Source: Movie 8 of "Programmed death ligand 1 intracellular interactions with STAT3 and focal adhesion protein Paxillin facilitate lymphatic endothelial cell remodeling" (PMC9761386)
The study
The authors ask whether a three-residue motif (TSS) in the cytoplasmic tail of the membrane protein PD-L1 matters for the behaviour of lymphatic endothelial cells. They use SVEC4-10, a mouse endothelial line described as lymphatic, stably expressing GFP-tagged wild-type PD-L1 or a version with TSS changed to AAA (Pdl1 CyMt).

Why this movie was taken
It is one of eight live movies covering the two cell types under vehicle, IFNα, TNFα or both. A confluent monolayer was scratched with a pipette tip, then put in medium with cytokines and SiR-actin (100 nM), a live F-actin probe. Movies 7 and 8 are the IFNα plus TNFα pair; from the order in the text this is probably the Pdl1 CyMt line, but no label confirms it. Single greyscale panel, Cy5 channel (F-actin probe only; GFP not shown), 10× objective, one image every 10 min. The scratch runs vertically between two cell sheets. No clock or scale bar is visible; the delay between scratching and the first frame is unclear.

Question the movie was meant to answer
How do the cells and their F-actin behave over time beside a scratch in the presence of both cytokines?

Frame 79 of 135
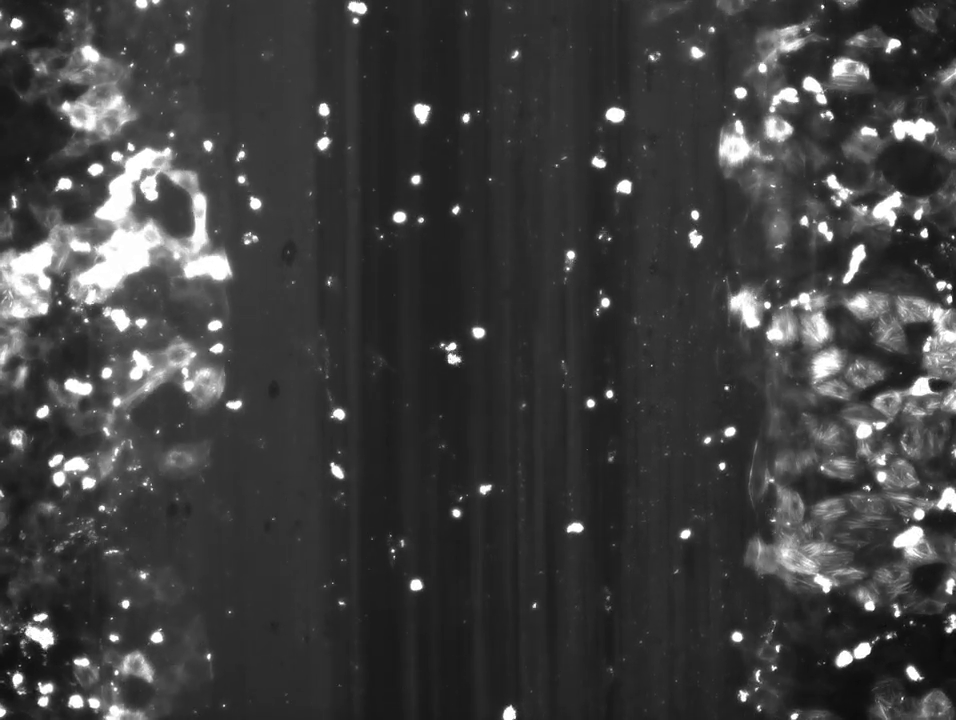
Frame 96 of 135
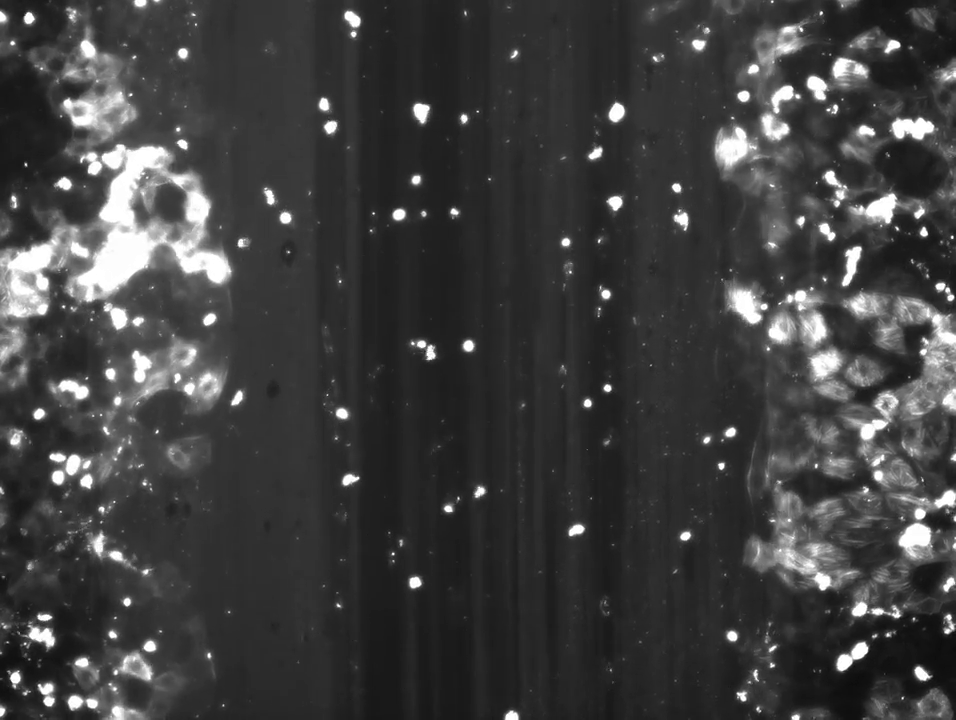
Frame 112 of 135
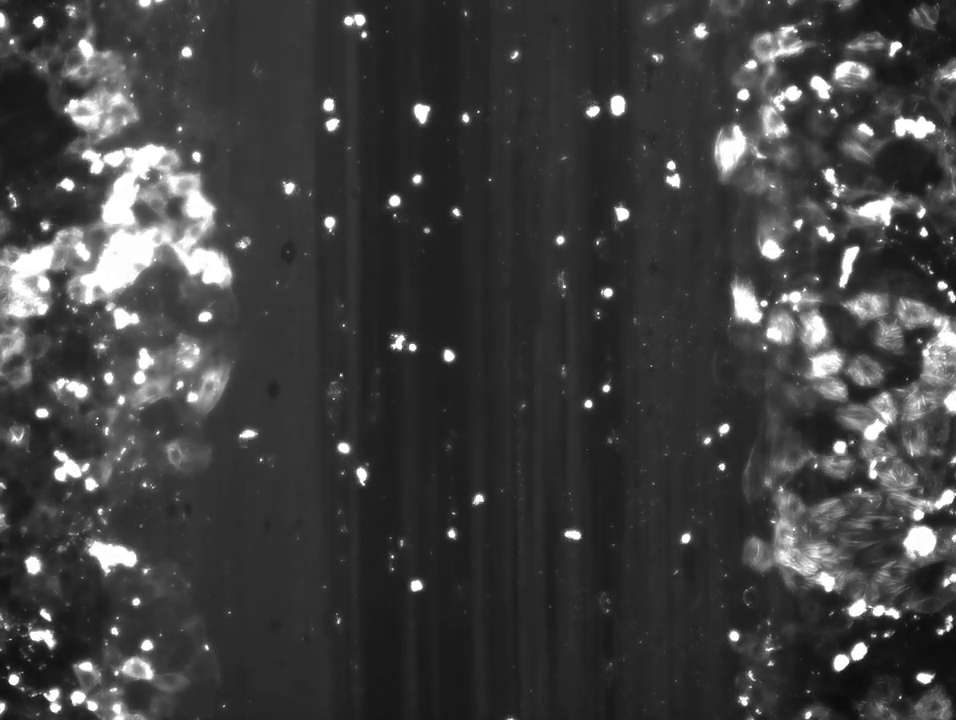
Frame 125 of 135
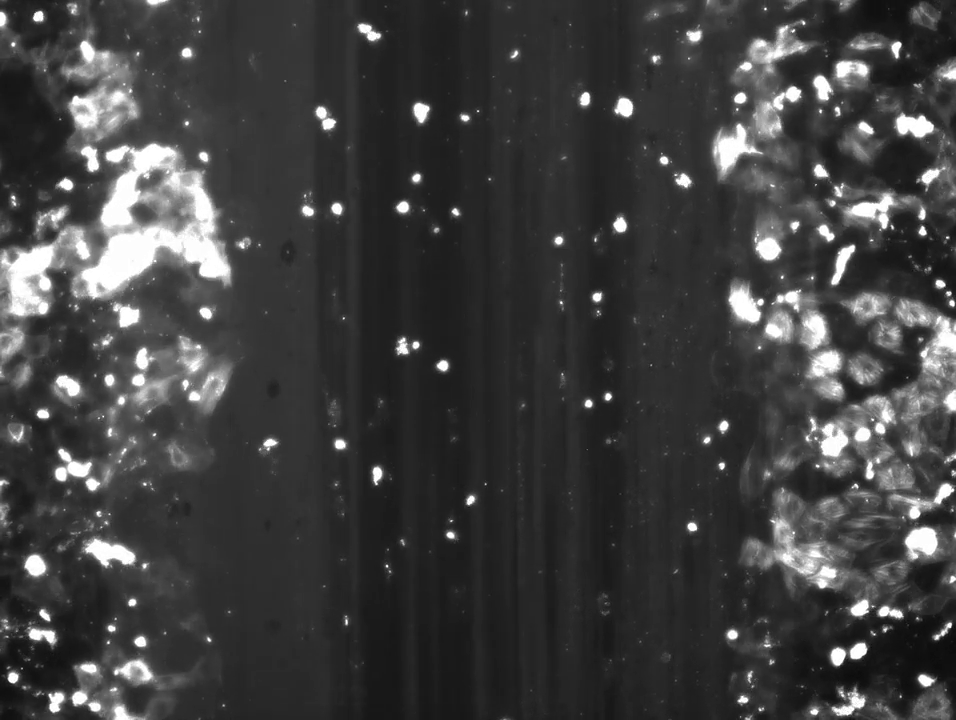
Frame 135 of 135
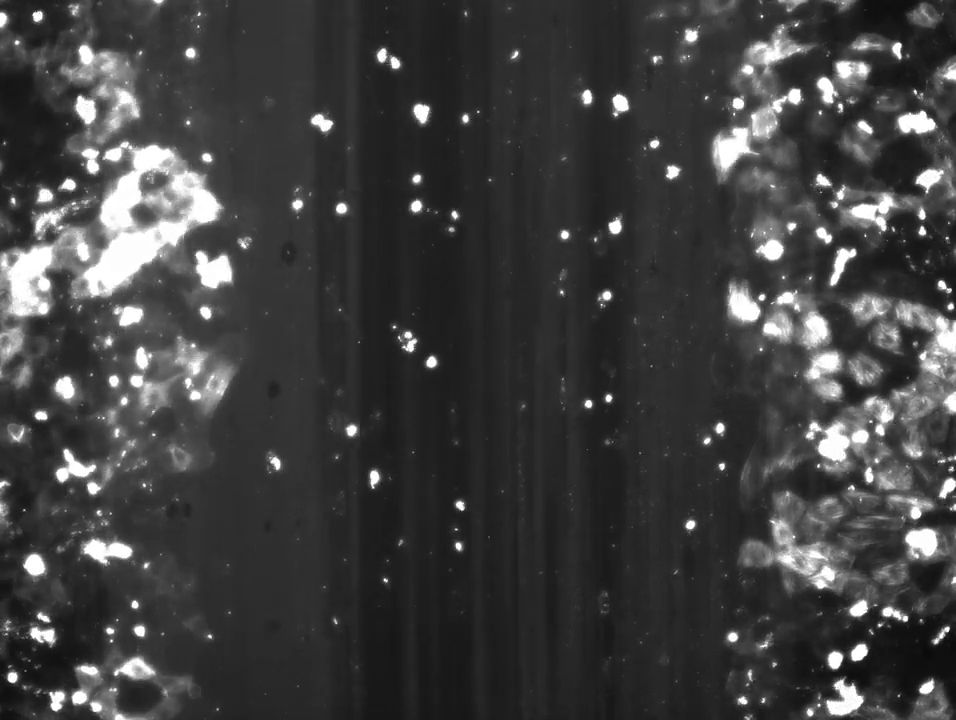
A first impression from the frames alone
Cells refill an enclosed hole but barely advance the open edge beside it. Frames show a large hole opening between frames 73 and 77, then shrinking to small dark pockets by about frame 112, while the wound-facing border hardly moves. The same cells can therefore spread over bare space when the gap is enclosed. In other sheets, closed gaps can be sealed by a contractile actin ring or by cells entering from all sides, whereas an open edge needs lasting front-rear polarity. Inference: this condition may spare rim-driven sealing while impairing polarised migration. Elastic relaxation of the torn rim is an alternative.

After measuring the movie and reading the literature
Torn hole refills while nearby edge creeps outward
One patch of cells beside the scratch ripped open and refilled over about six and a half hours, its rim moving on average two to four times faster than the border facing the scratch, but that border kept creeping outward exactly as before, so the movie does not show that these cells can fill holes yet cannot move into the scratch.

The test this claim needs, enclosed holes against straight gaps in both cell lines with myosin or inhibitors, cannot be run on these movies, and the test that can be run went partly against it. The scratch-facing border was said to hardly move. It moves slowly but steadily: about 0.27 pixels per unique frame before the tear and 0.26 after. It does not stall while the hole fills.

The hole itself is real, one of one followed to closure in Movie 8. A web of stretched, strongly labelled cells is intact in frame 74 and gone in frame 75. The tear pushes the border outward by a few pixels. The floor matches the open scratch in grey level (58 against 57-58), so thick cells do not hide it. It shrinks from about 2100 pixels to nothing detectable by frame 128, the same at three thresholds. With 26 duplicate frames removed, this takes about 6.5 hours.

One part of the contrast survives. Measured from a fixed centre in eight directions, the rim moves inward 12 to 37 pixels between frames 78 and 118, mean 19, against about 5 to 9 outward. The slowest direction is the wall shared with the scratch, where the inner face moves only about 1.4 to 2 times as far as the outer. The fastest is led by a dim cell from the far side. The outer border may not even be free, because a faint strip lies beyond it.

Other movies give no rule. In Movie 5, with TNFα alone, three tears were examined: none closed by the end, one shrank by about 65% and two stayed mostly open. That is a different arm, so it does not refute the idea for both cytokines. Within Movie 8, a dark cleft in the right sheet persists.

The simplest account is rupture of a tense patch and refilling by neighbours, beside an edge that goes on creeping as before. I withdraw my earlier statement that the wall cell spreads outward because of the tear, since it was already advancing. Tension, crawling and ring contraction are untested; saturation hides any actin ring.

The source paper reports slower scratch closure in the mutant with both cytokines, but I found no mention of holes in the passages and Figures 2, 3 and 5; the supplement was readable as legends only. Sudden recoil, gap and lamellipodial filling in endothelium is already described in PMC4320108, and geometry-dependent speed in PMC4510701. What remains is one larger, slower example.

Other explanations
1. Condition spares rim-driven sealing but impairs polarised migration. For: rim 2-4 times faster than border in 1 of 1 closing hole. Against: the border is slow but not stalled; the shared wall differs only about 1.4-2 fold; no rim actin visible because of saturation; 0 of 3 Movie 5 tears close, although that is TNFα alone and the line is inferred. Needed tests (enclosed against straight gaps in both lines, myosin, inhibitors) cannot be run here. About 5%.
2. General geometry effect, faster at inward-curved edges (PMC4510701). For: direction fits. Against: uneven closure led by one cell; enclosed holes elsewhere persist. Contributor, about 35%.
3. Pure elastic relaxation. For: recoil is immediate. Against: area plateaus to about frame 83, then closes over hours with dim cell material entering. Main cause about 10%.
4. Overlap or focus artefact. Against: core equals scratch level, consistent at three thresholds. About 3%.
5. Border slowed by a dim cell or residue outside it. For: dim strip. Against: may be haze or substrate. Contributor, about 40%.
6. Brightening probe moves threshold edges. Against: the steepest-edge measure also shows the outer advance (206 to 212). Minor.

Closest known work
Nearest: PMC4320108 (opened in passages). Same: endothelial cells show sudden recoil of cortical actin fibres, a gap opens, lamellipodia fill it. Differs: thrombin, small transient gap, no scratch border alongside. Left as new: only a larger, slower example in SVEC4-10 cells beside a scratch, n = 1.
PMC4510701 (opened in passages): edges of inward-curved gaps advance faster, through a purse string added to crawling. Same: predicts rim faster than flat edge. Differs: MDCK and fly, controlled shapes.
PMC12527913 (opened in passages): curvature selects crawling or purse string in MDCK.
Search abstracts only, not opened: PMC4309897, PMC12454053, PMC13469578.

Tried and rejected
My first reading, that the wall cell re-spreads both ways because of the tear, was rejected as a cause: the border moved at the same rate beforehand. My first use of Movie 5 as plain counter-evidence was narrowed: one of its three tears does shrink (dark area below 75 in a fixed box, 3266 px at frame 43 to 1152 at 130), one does not (1962 at 60, 2642 at 92, 1854 at 135), and one barely does (2000 at 98 to 1906 at 133, box clipped at left and top). Fixed boxes may include neighbouring dark areas. Automatic search for sudden losses in six movies finds the main hole but many hits are debris or rounding cells, so its counts are not used. Connected-area tracking in Movies 5 and 6 leaked into surroundings. Movie 2 frame 93, a rounding cell whose gap is re-covered, is not counted as a tear. The Movie 8 loss at frame 110 is soon covered by bright rounded material and cannot be scored. No pixel size is given. Saturation prevents a purse-string test.

